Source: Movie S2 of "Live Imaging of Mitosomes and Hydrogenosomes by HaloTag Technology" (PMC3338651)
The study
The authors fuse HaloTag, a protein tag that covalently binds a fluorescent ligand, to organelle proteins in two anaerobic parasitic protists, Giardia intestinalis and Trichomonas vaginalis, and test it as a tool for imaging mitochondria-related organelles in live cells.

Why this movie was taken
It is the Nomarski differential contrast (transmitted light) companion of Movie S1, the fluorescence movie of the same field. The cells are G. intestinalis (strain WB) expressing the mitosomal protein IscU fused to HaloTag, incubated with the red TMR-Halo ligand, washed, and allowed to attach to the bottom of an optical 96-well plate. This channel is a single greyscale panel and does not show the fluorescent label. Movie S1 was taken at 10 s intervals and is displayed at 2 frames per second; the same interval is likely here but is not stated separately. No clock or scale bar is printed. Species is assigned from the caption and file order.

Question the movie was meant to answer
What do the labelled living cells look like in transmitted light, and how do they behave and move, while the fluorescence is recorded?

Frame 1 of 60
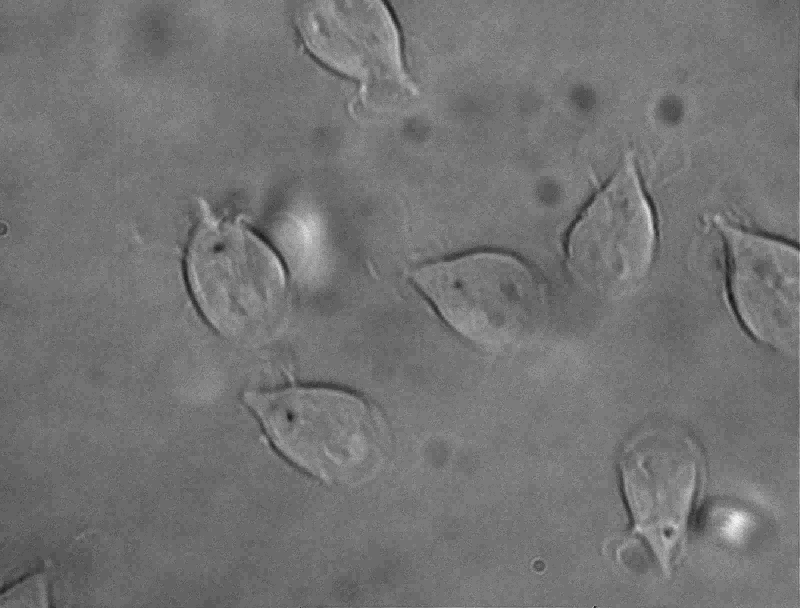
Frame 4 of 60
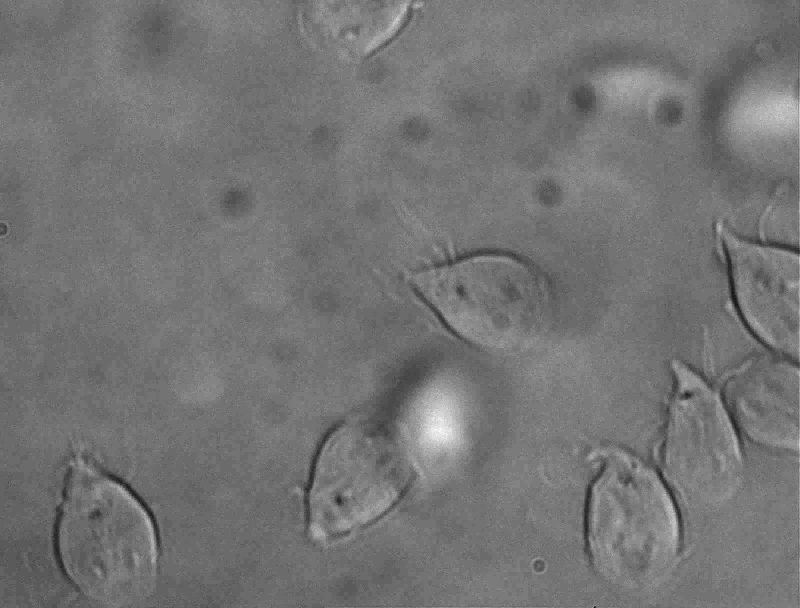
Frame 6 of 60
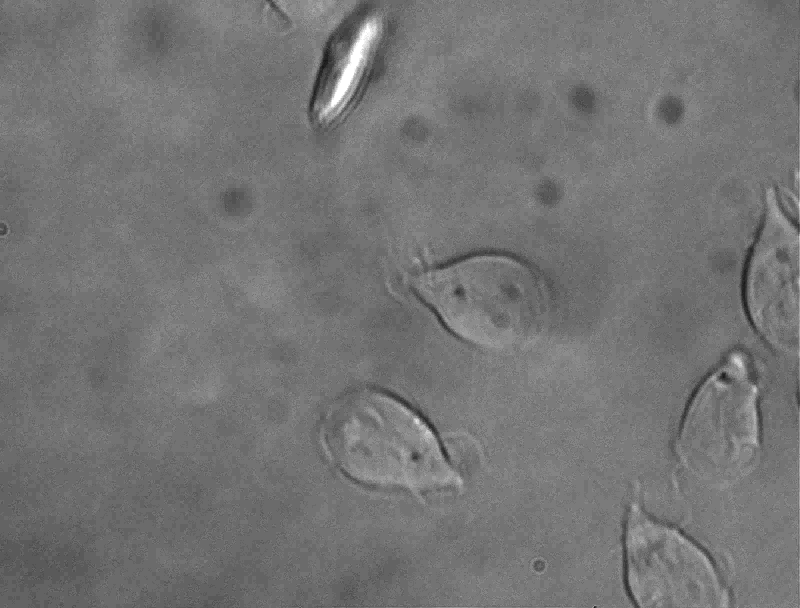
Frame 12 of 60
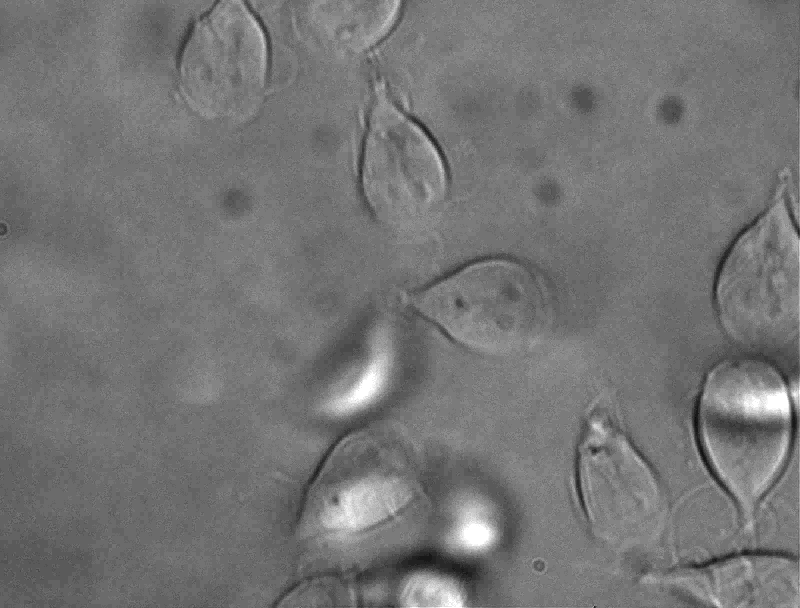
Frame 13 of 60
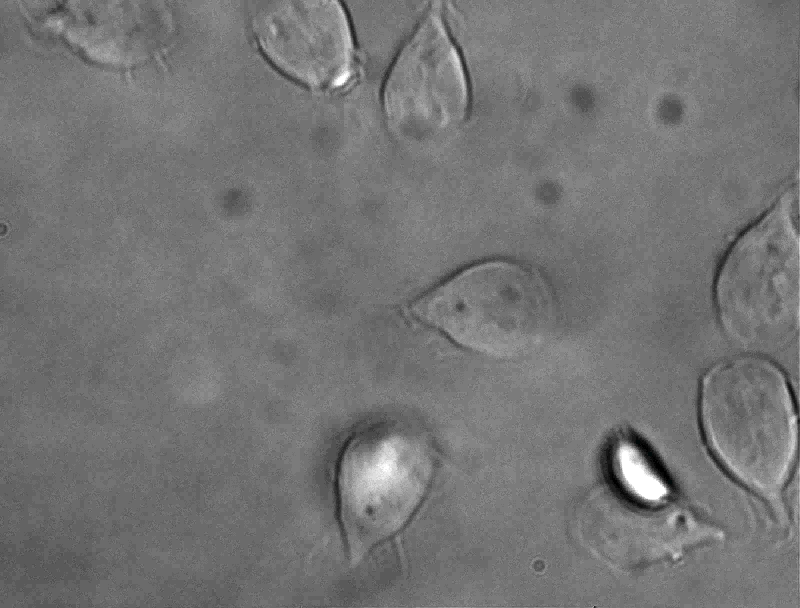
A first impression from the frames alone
The swiveller may orbit a pivot off its own midline, making tight one-sided circles rather than spinning in place. Seen: through successive turns the cell's centre appears to trace a small closed loop. It lies to one side when the tail points one way and on the opposite side half a turn later, and it returns near the same spot each circuit. By eye, the fixed point lies forward of the cell centre and on the inside of the turn (left of the heading, as displayed). The loop drifts by less than about a body length over most of the movie. Inference: the motion would combine turning with slight forward skating, as if one side of the disc or flange rim dragged while the flagella pushed. Circling this tightly could keep a poorly gripping parasite at one site without a firm seal. The notes describe a loosely held disc with small drift, not a body-fixed, off-axis pivot. Eye estimates from thumbnails are rough, and identity is less certain in the crowded frames 27-38.

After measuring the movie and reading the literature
A loosely held Giardia circles slightly off-centre
One loosely held Giardia cell turned about four and a half times in ten minutes around a point to one side of its midline, but the point changed sides when the turn reversed, so it looks like slow forward skating with a turn and not a fixed pivot in the body.

A Giardia trophozoite grips a surface with a ventral disc under its front half while its flagella keep beating. In this movie one cell beside the central one never settles. The first reader proposed that it turns about a pivot fixed in its body, left of the midline. The off-midline turning is real in this one cell; the fixed pivot is not supported.

I followed the cell through all 60 frames. Aligned to its own axis it keeps the same internal pattern, so it is one cell. It made four and a half net turns, counter-clockwise as displayed. Averaged over the good steps, the body point that moved least lies level with the nuclei and 19 px left of the symmetry axis, about two fifths of the half-width (95% 14-24). Synthetic cells spinning on their midline never gave more than 4.4 px. Over frames 1-27 the pivot stayed within a quarter of a body length; later it slipped in jumps.

The decisive check is the rare reversal. In 25 of 25 good counter-clockwise steps above 20 deg the centre was on the left. In clockwise steps above 10 deg it was on the left in 0 of 4 good ones, 0 of 5 in all. A grip fixed on the left would have sent the cell backward; it still moved forward. The central cell behaved alike: inside the turn in 8 of 9 counter-clockwise and 2 of 2 clockwise steps, with a smaller average offset (6 px, interval including zero).

The simplest account is turning about the disc region with net forward skating, which places the centre inside the turn. An inside-of-turn rule fits better than a fixed left pivot (1.2 px, 95% 0.3-2.9). How tightly skating follows turning is open, since constant forward speed does as well as the fixed pivot on all good steps. That the central cell's smaller offset reflects firmer grip is inference from two cells. Much of the visible loop is expected anyway, because the disc lies ahead of the cell centre.

No movie here shows contacts or flagellar forces, and the swiveller is unlabelled in fluorescence. Image handedness is uncalibrated and 10 s sampling leaves turn direction formally open. The source paper does not describe the motion. Skimming, flagella-driven rotation and local circling are already published. What remains is a careful measurement of one skating cell, with a second for comparison.

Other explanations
1. Body-fixed one-sided drag by disc or flange: about 8%. For: counter-clockwise centres all lie left and are stable in time. Against: 0 of 5 clockwise centres lie left, and the model comparison goes against it. Grip that switches sides with the turn would fit but cannot be told from skating here.

2. Plain on-axis disc spinning mis-measured: about 5%. Against: synthetic control, dot-only fit, axis averaged over all headings. For the central cell it is not excluded, since its average interval includes zero.

3. Fixed tether on the glass: about 3%. Against: the centre slips in jumps and drifts about one body length.

4. Pushing by other cells or flow: about 4%. Collisions occur at frames 12-13 and 21-22, but turning goes on in clear frames.

5. Exchange of the cell: under 3%.

6. Undersampling: at 10 s, +50 deg and -310 deg look alike. Pivot position is unaffected, but turn direction, and so the inside-of-turn rule, depends on taking the smaller angle. Smooth small and moderate steps make that likely, not certain.

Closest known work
Nearest: PMC3150270 (House 2011; opened). Skimming cells touch by flange and a discontinuous disc edge; rotation is attributed to anterior flagella and forward movement to ventral flagella. Same: turning plus skimming in loose attachment. Left as new: only a measured centre of turning in one cell, inside the turn and level with the nuclei.

PMC8805028 (opened): circular swimming with intermittent attachment over epithelium, and earlier circular movement on glass cited. It already proposes that circling revisits sites. Different: tracked as points at 41.5 um/s, no net handedness, no body-frame centre.

PMC9089883 (opened): flange is the main contact while skimming; no pivot in the passages read.

PMC8986099 (opened): nothing relevant in the passages found.

PMC3439489 and PMC3243723: abstract openings only, not opened. Older high-speed studies on glass were not found openly and may contain a similar description.

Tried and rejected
Body-fixed left pivot: not supported (0 of 5 clockwise steps; model comparison). On-axis spin as the whole story for the swiveller: rejected by controls. Constant forward speed: not excluded on all good steps. Fluorescence as an independent check: cell not visible. A lower-right cell in frames 2-17 was viewed as a third case but not tracked, because neighbours overlap and its identity is unsure. Disc handedness and camera orientation could not be resolved, so left and right are as displayed. Contact imaging, faster sampling and more cells are needed and cannot be had from these files. The central cell's global fixed-point fit (15 px left) conflicts with its 6 px step fit; I gave it less weight because it mixes in drift and pose errors.

